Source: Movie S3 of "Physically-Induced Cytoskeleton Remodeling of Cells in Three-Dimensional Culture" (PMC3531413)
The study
The authors grow chicken embryo fibroblasts for three days in ring-shaped type I collagen tissue constructs, stretch the constructs over a confocal microscope, hold them at fixed length, and follow cell shape and the actin cytoskeleton in living cells.

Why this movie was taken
It follows one cell, also shown as stills in a main figure, around a rapid, sustained stretch. The stretch direction is vertical in the image. Red is mCherry-LifeAct, which labels F-actin; only 5-10% of cells carry it, so most neighbours are unseen. The paper calls the thin extensions of such cells filopodium-like protrusions. No drug treatment is mentioned for this cell. Single panel, 7 frames, 20X objective. Confocal stacks were taken every 5 min during a 30 min hold, the first about 2 min after stretch. There is no clock or scale bar. Local stretch was about 5% or 10%; which applies here is not stated. The first frame is probably before the stretch, but this is not stated.

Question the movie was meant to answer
How do the shape and F-actin distribution of a fibroblast in a 3D gel behave around a sustained stretch?

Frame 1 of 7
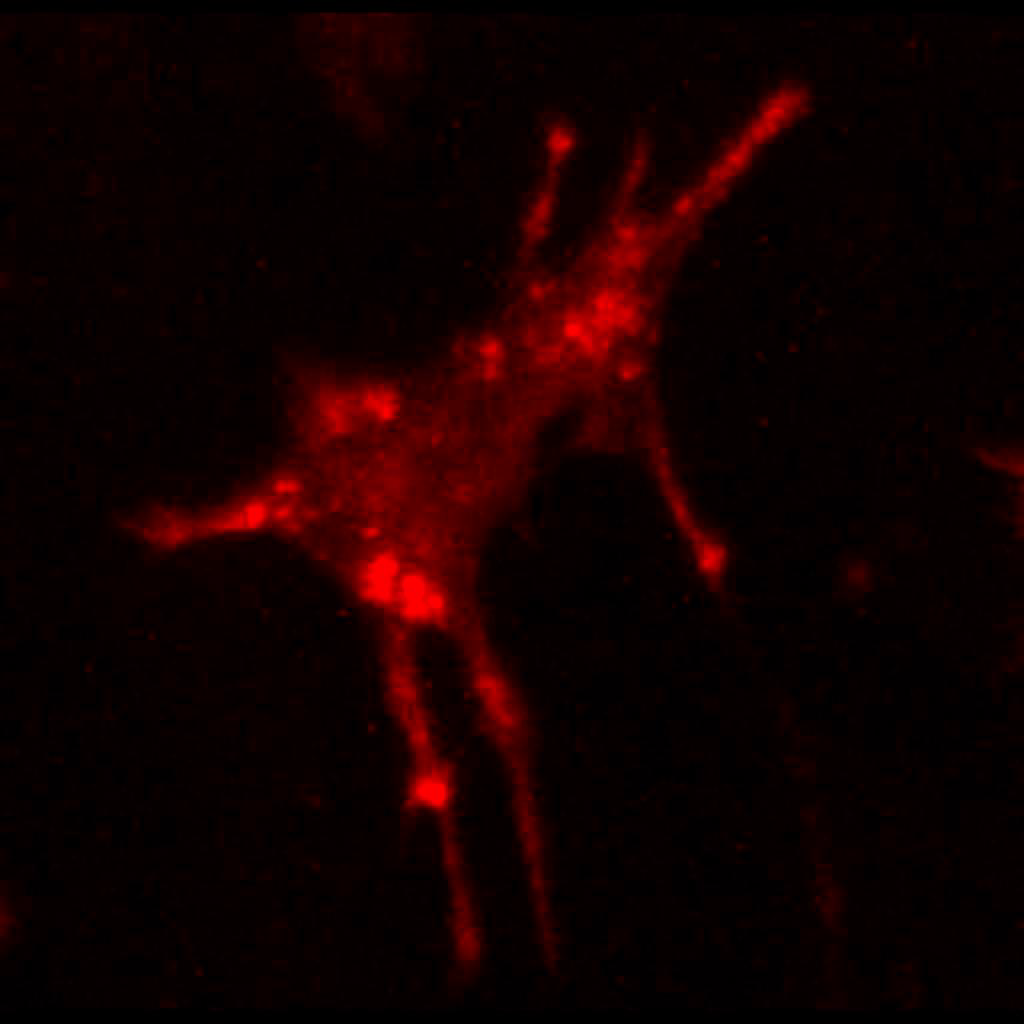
This fibroblast is suspended in a mesh of type I collagen fibrils. In such gels, fibroblasts grip fibrils through integrin adhesions, largely along their extensions, and myosin II pulling on F-actin keeps cell and matrix under mutual tension. A stretch of the construct should therefore reach the actin network through those attachments. The experiment asks whether that network holds, breaks down or rebuilds when the strain is kept on, and whether the cell's shape follows.

The cell is now well spread and branched; this frame alone cannot say whether it is still at rest or already stretched. Its body runs obliquely to the stretch axis and sends out several filopodium-like protrusions. Two long ones at the lower end lie close to that axis and so should take much of the strain, whereas the side protrusion lies nearly across it. LifeAct shows F-actin running along the protrusions and concentrated in clumps, the strongest where the two long protrusions leave the body, with others partway along or at the tips of extensions. These could be adhesion-linked actin, small ruffles or contractile aggregates; LifeAct alone cannot say. The central body carries only a diffuse signal with no clear stress fibres, as is common in soft 3D gels, though fine bundles could go unresolved at 20X.

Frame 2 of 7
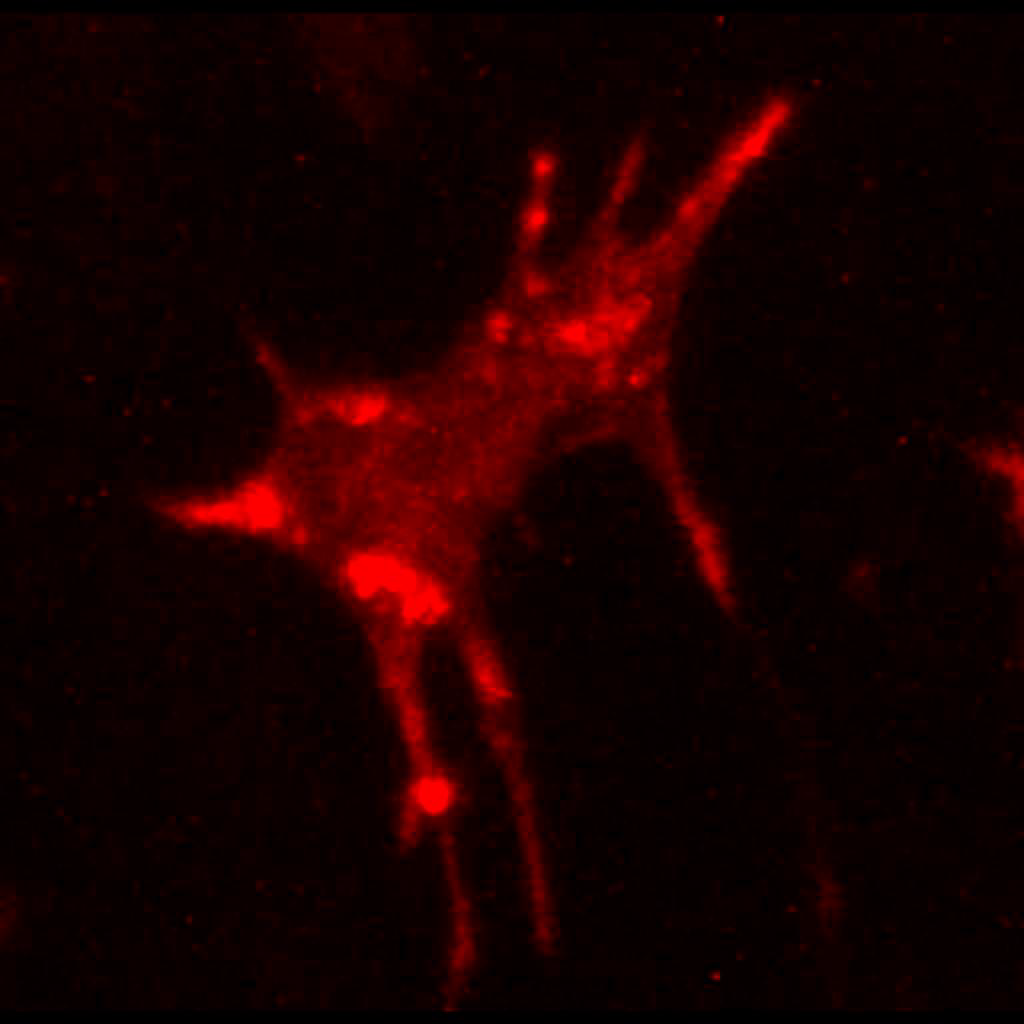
The fibroblast is remodelling its F-actin locally while keeping its overall form, much as expected if protrusive assembly and myosin-driven contraction are both active. LifeAct signal gathers into a dense mass at the base of the side protrusion as that protrusion shortens, and the clump at the root of the two long extensions enlarges. Actin probably flows inward or contracts there, though new assembly could also contribute. The body's diffuse signal rises only about 15%, which may account for part of the root clump's growth but not for the new mass at the side protrusion. Meanwhile the cell grows or reveals a thin spike at a previously blunt corner. One long lower extension reaches further, and so does the right-hand extension, whose tip now meets a faint labelled thread, perhaps another cell's process or its own thin continuation. Of the three upper extensions only the small outer one clearly draws back, carrying its tip bead with it. Each protrusion therefore behaves independently rather than the cell collapsing.

The cell does not lengthen along the stretch axis, and seven stacks at 5 min spacing would fill the hold. This is therefore probably remodelling under already-applied strain.

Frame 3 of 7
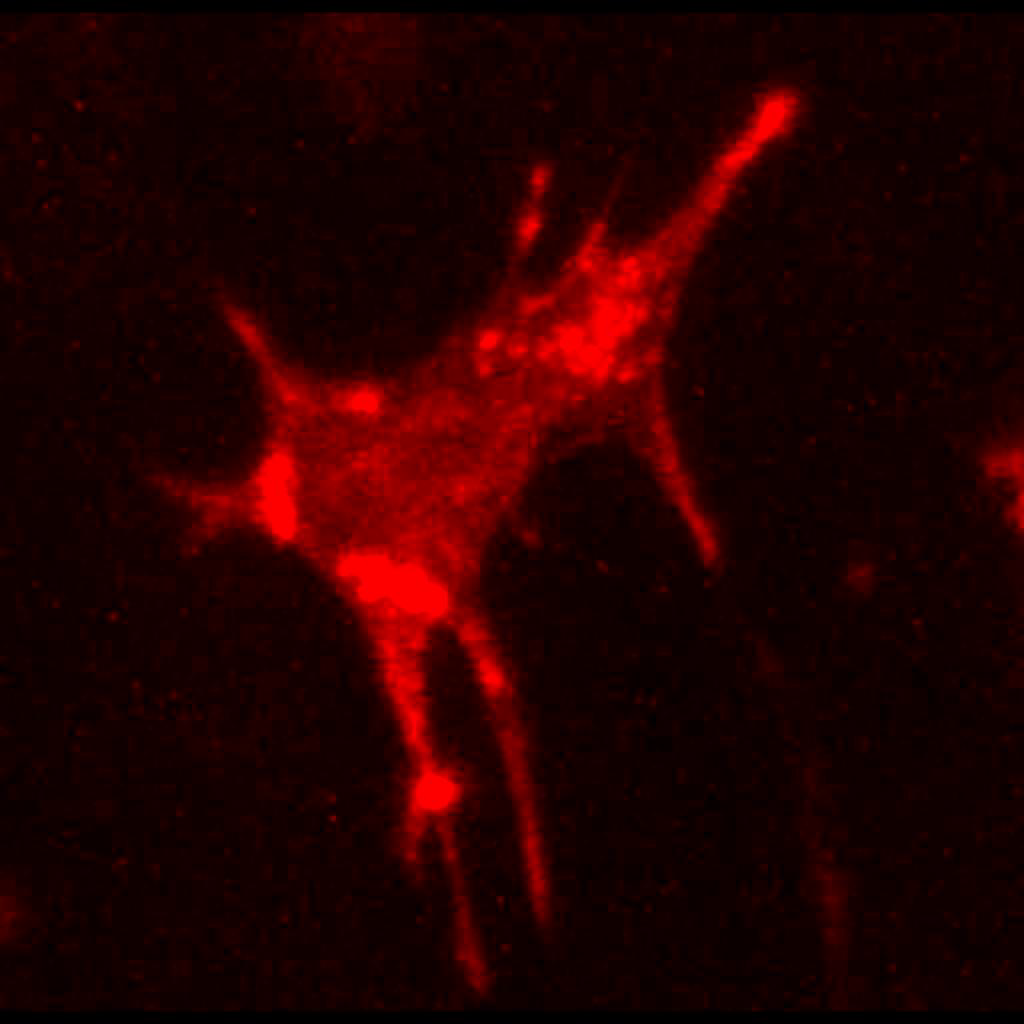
The fibroblast is clearing F-actin from its side protrusion and concentrating it in the adjacent cortex while extending the neighbouring spike. The side protrusion's shaft dims and frays into faint strands, and LifeAct condenses at its base into a compact band along the cell edge. Retrograde flow with myosin contraction would explain this, as would disassembly in the shaft with new assembly at the base. The faint strands may be membrane still held by collagen adhesions. The adjacent corner spike lengthens and thickens, which favours real growth over its merely coming into view.

The cell draws in elsewhere. The middle upper extension collapses to a thin thread as actin gathers at its base on the upper pole, and both long lower extensions shorten slightly. The right-hand extension also retreats, opening a gap between its tip and the faint thread it had met, so any hold it had there has probably been released. The body's diffuse signal rises by about 30%, more than in the out-of-focus neighbours, so the brighter pole and root masses may partly reflect more F-actin, a thicker cell or a focus change across the whole cell; that cannot explain the dimming shaft. The cell again shows no lengthening along the stretch axis, so no stretch step is evident here, only local redistribution.

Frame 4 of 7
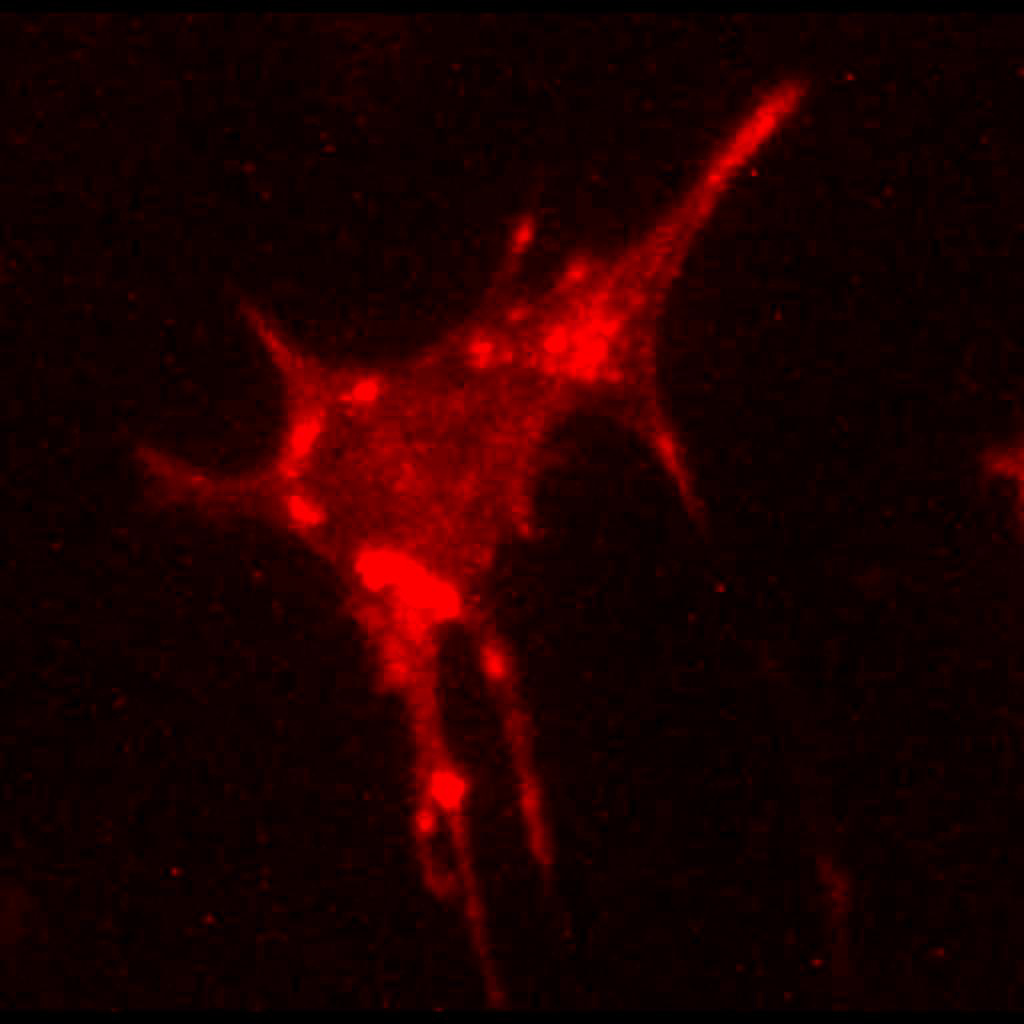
The fibroblast is breaking up the cortical actin band it had just built at the base of its side protrusion, so that condensation was short-lived. The band is now two smaller clumps set slightly inward, while the body keeps a similar diffuse signal, which argues for local disassembly or dispersal rather than bleaching, though a focus shift could contribute. The side protrusion itself persists, faint but reaching slightly further, so losing most of its actin did not lead straight to withdrawal.

Elsewhere, losses outnumber gains. The corner spike thins and draws back, the middle upper extension is gone, and the right-hand extension retreats again as the thin web of cytoplasm joining its root to the body recedes. The small outer upper extension loses its tip bead; the bead that remains is probably the inner of its two, hardly moved, although fusion of the pair cannot be excluded. One long lower extension advances and its side branch remodels around the actin knot, while its partner's distal end fades and shortens. The large mass at their shared root endures, probably a stable contractile or adhesive hub. The cell's outline shows no lengthening along the stretch axis.

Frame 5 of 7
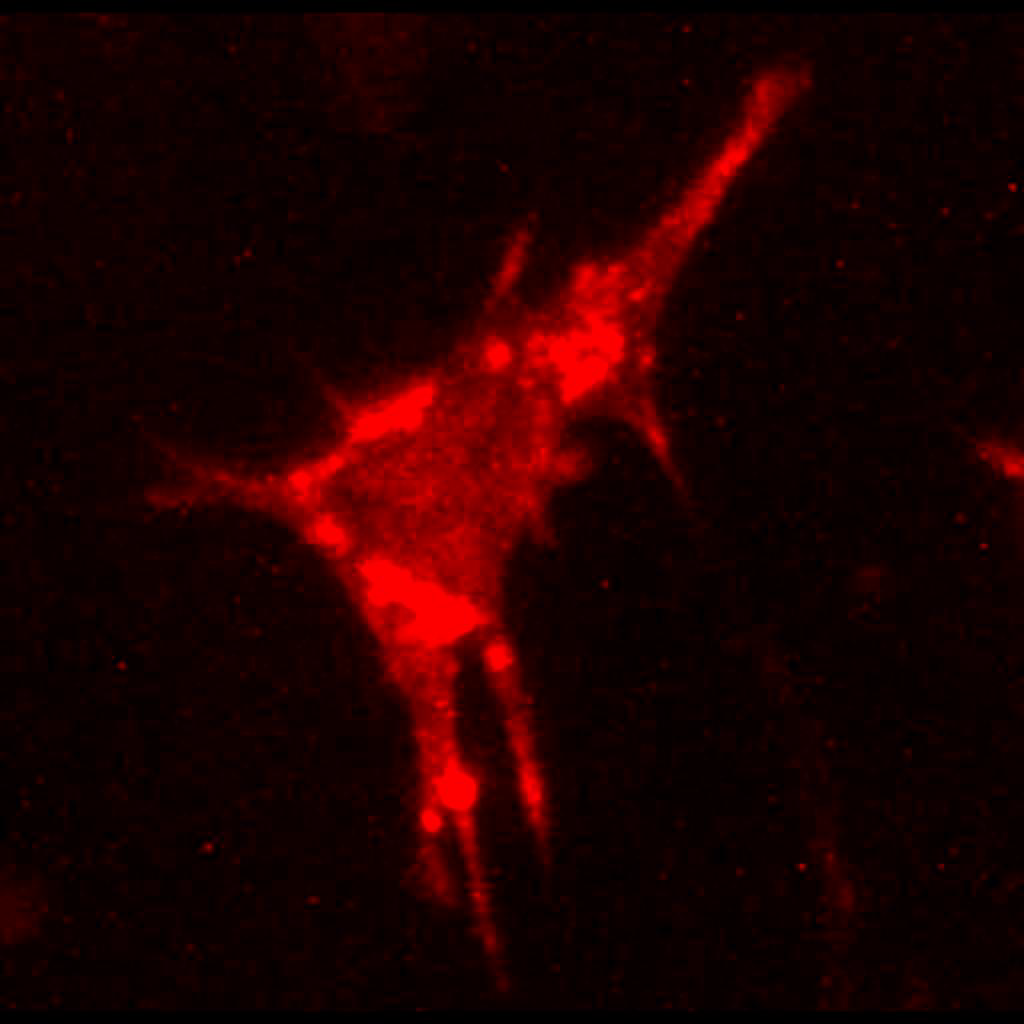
The fibroblast is withdrawing its corner spike and gathering F-actin into a dense band at the spike's base. The spike shrinks to a faint thread, the corner it held up sinks inward, and the cell edge there becomes straighter. This resembles the earlier condensation beneath the side protrusion, so actin gathering at the base may be a recurring part of protrusion loss. Myosin-driven contraction after adhesions weaken is a likely cause. The band could form from clumps already nearby, from inflow or from new assembly; one snapshot per interval cannot separate these.

The side protrusion stays faint but now forks, and a blunt new projection pushes out from the opposite concave edge beside an older small nub, so protrusive activity continues elsewhere. The masses at the upper pole and at the root of the long extensions enlarge. The body brightens modestly, so thickness or focus may contribute, but the fading spike shows real local redistribution. Both long lower extensions persist near the stretch axis, slightly shorter at their visible tips, with no lengthening of the cell.

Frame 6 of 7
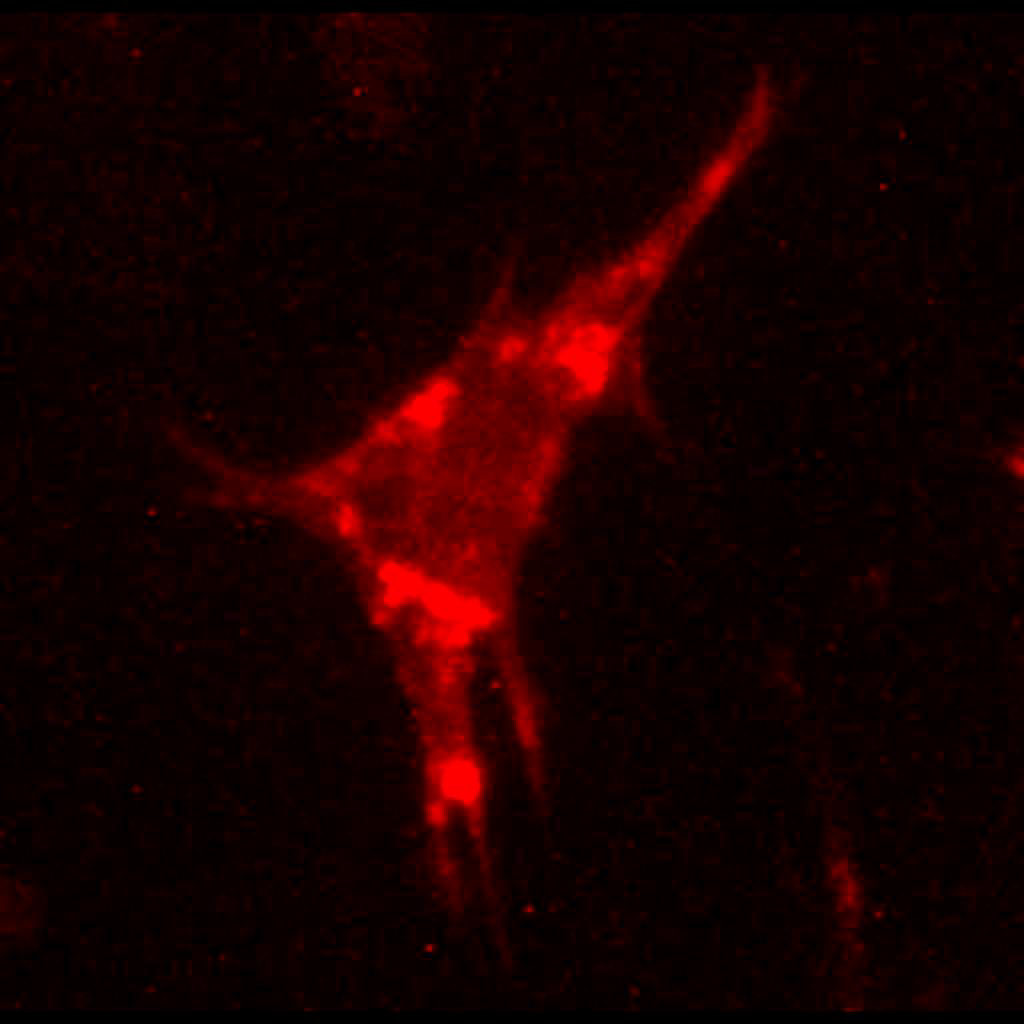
The fibroblast is now simplifying its outline and losing LifeAct signal across most of the cell, while its main actin masses persist. The corner spike is gone, leaving a taut, concave edge, and the F-actin band at its base has shrunk to a clump nearer the upper pole. As beneath the side protrusion, condensation was followed by dispersal, which suggests that such bands can be short-lived. The projections on the opposite edge have also gone; the blunt one was a brief probe.

The long upper extension narrows to a pointed tip, the small upper one is reduced to a faint thread without its bead, and the right-hand one retreats to a stub. The separate lower extension loses its root bead and visibly shortens. The body dims by roughly a quarter, so net F-actin disassembly is possible, but a focus shift could contribute, especially as the faint labelled strand alongside nearly doubles in brightness. The actin knot shifts slightly toward the lower hub, narrowing the gap between them by about 7%. That is the opposite of what a new stretch along this axis would do and fits slight contraction of the extension.

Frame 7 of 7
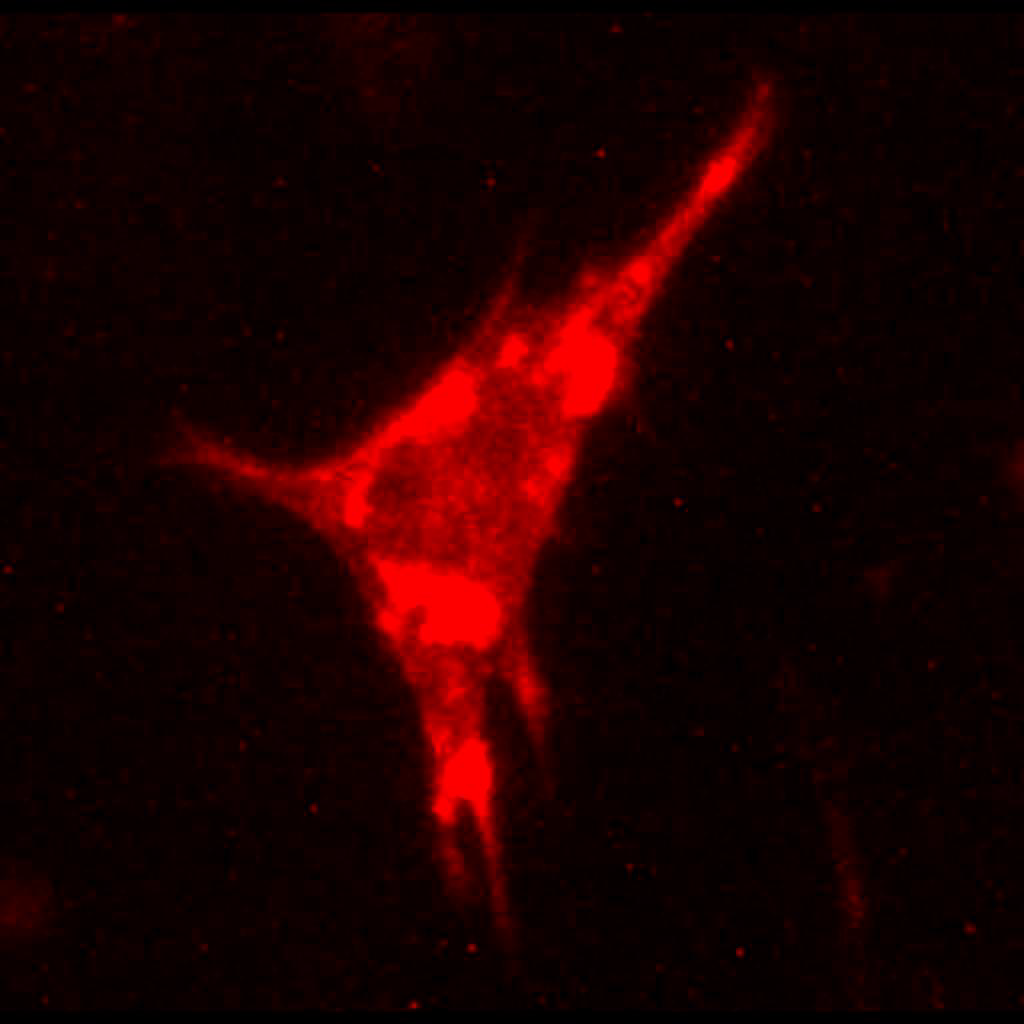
The fibroblast is now rebuilding or regaining LifeAct signal while its protrusions mostly stay the same or draw in. The lower hub, the knot beyond it and the upper-pole mass look larger and brighter, and F-actin again forms a band along the edge left by the lost corner spike and at the base of the side protrusion. These bands can therefore re-form without a new retraction, perhaps as cortical actin under tension. The body brightens too, by roughly 40-60%, and the masses are at the limit of the display, so how much they truly grow is uncertain. The faint neighbouring strand dims over the same interval, so the gain is not general brightening of the image, but a depth shift could favour one and not the other. This rapid reversal weakens the case for net disassembly in frame 6.

The side protrusion's fork gathers into one clearer strand, the right-hand extension is reduced to the faintest stub, and the lower tips retreat slightly. Hub and knot remain similarly spaced. Over the movie, the cell keeps its hubs and its oblique main axis, which tilts only a few degrees toward the stretch direction as it narrows. Without a confirmed pre-stretch frame, this cannot be attributed to stretch rather than normal turnover.

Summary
This fibroblast holds itself in collagen through actin-rich extensions, probably balancing myosin-driven tension against adhesions to the fibrils. No stretch step appears between any two frames, so all seven probably belong to the hold, running from about 2 to 32 min after stretch.

Frame 1 (about 2 min) shows a branched cell with F-actin in scattered clumps. By frame 3 (about 12 min) LifeAct has condensed at the base of the dimming side protrusion while a neighbouring corner spike grows, and the right-hand extension has drawn away from a faint labelled thread it had met in frame 2. In frame 4 (about 17 min) the cortical band breaks up, the spike draws back and the middle upper extension is gone; by frame 6 (about 27 min) the spike is gone too. The right-hand extension is reduced to a bare trace by frame 7 (about 32 min), and one long lower extension shortens steadily. The body becomes narrower, with concave edges between the surviving extensions. After a dip in frame 6, LifeAct strengthens across the body, hub, knot and upper pole. The main axis survives throughout.

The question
The movie answers this partly. During the probable hold, the fibroblast keeps its axis and main actin hubs but loses or shortens most protrusions. Its spread across the stretch direction falls by about 12%, its spread along that direction by only about 3%, and its long axis tilts about 3 degrees toward it. The scattered clumps give way to fewer masses (compare frames 1, 4 and 7), but body signal nearly doubles too, so their true growth is uncertain. The actin network as a whole is not dismantled; the dimming in frame 6 reverses in frame 7 and may partly reflect focus.

The immediate response to stretch is not shown. Cell length along the stretch axis changes by less than 1% between frames 1 and 3, whereas another cell in the same study (Movie S1) lengthens by about 4.5% between its first two frames. A different cell filmed before stretch (Movie S2) also extends and retracts protrusions as actin spots come and go. Without this cell's own pre-stretch record, stretch cannot be named as the cause.

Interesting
First, proximity to the stretch axis did not predict survival. Of the two lower extensions, the one with the persistent knot remained long while its partner shortened; the right-hand extension, also near the axis, was almost lost, yet the transverse side protrusion survived, though faint. The knot may mark firm anchorage, although it shifted slightly toward the hub in frame 6. I have low confidence, from one cell; imaging paxillin with labelled collagen, then cutting single extensions by laser, would test it.

Second, a small upper extension carried two actin beads. The outer one moved toward the body in frames 1–3 and was gone by frame 4; the inner one moved little until frame 4, then further in frame 5, and was gone by frame 6. This suggests a contracting tip or retrograde transport followed by loss or fusion of beads. Confidence is moderate for the movement, low for bead identity and cause; imaging every few seconds with photoactivated actin, with and without blebbistatin, could distinguish these.

Third, the outline became a near-triangle with concave edges, and F-actin bands lay along the upper edge and at its corners (frames 6 and 7). This could be a tensed cortex pulling between fewer anchors. Confidence is moderate for the shape, low for tension; myosin imaging and laser cuts of the edge, measuring recoil, would test it.

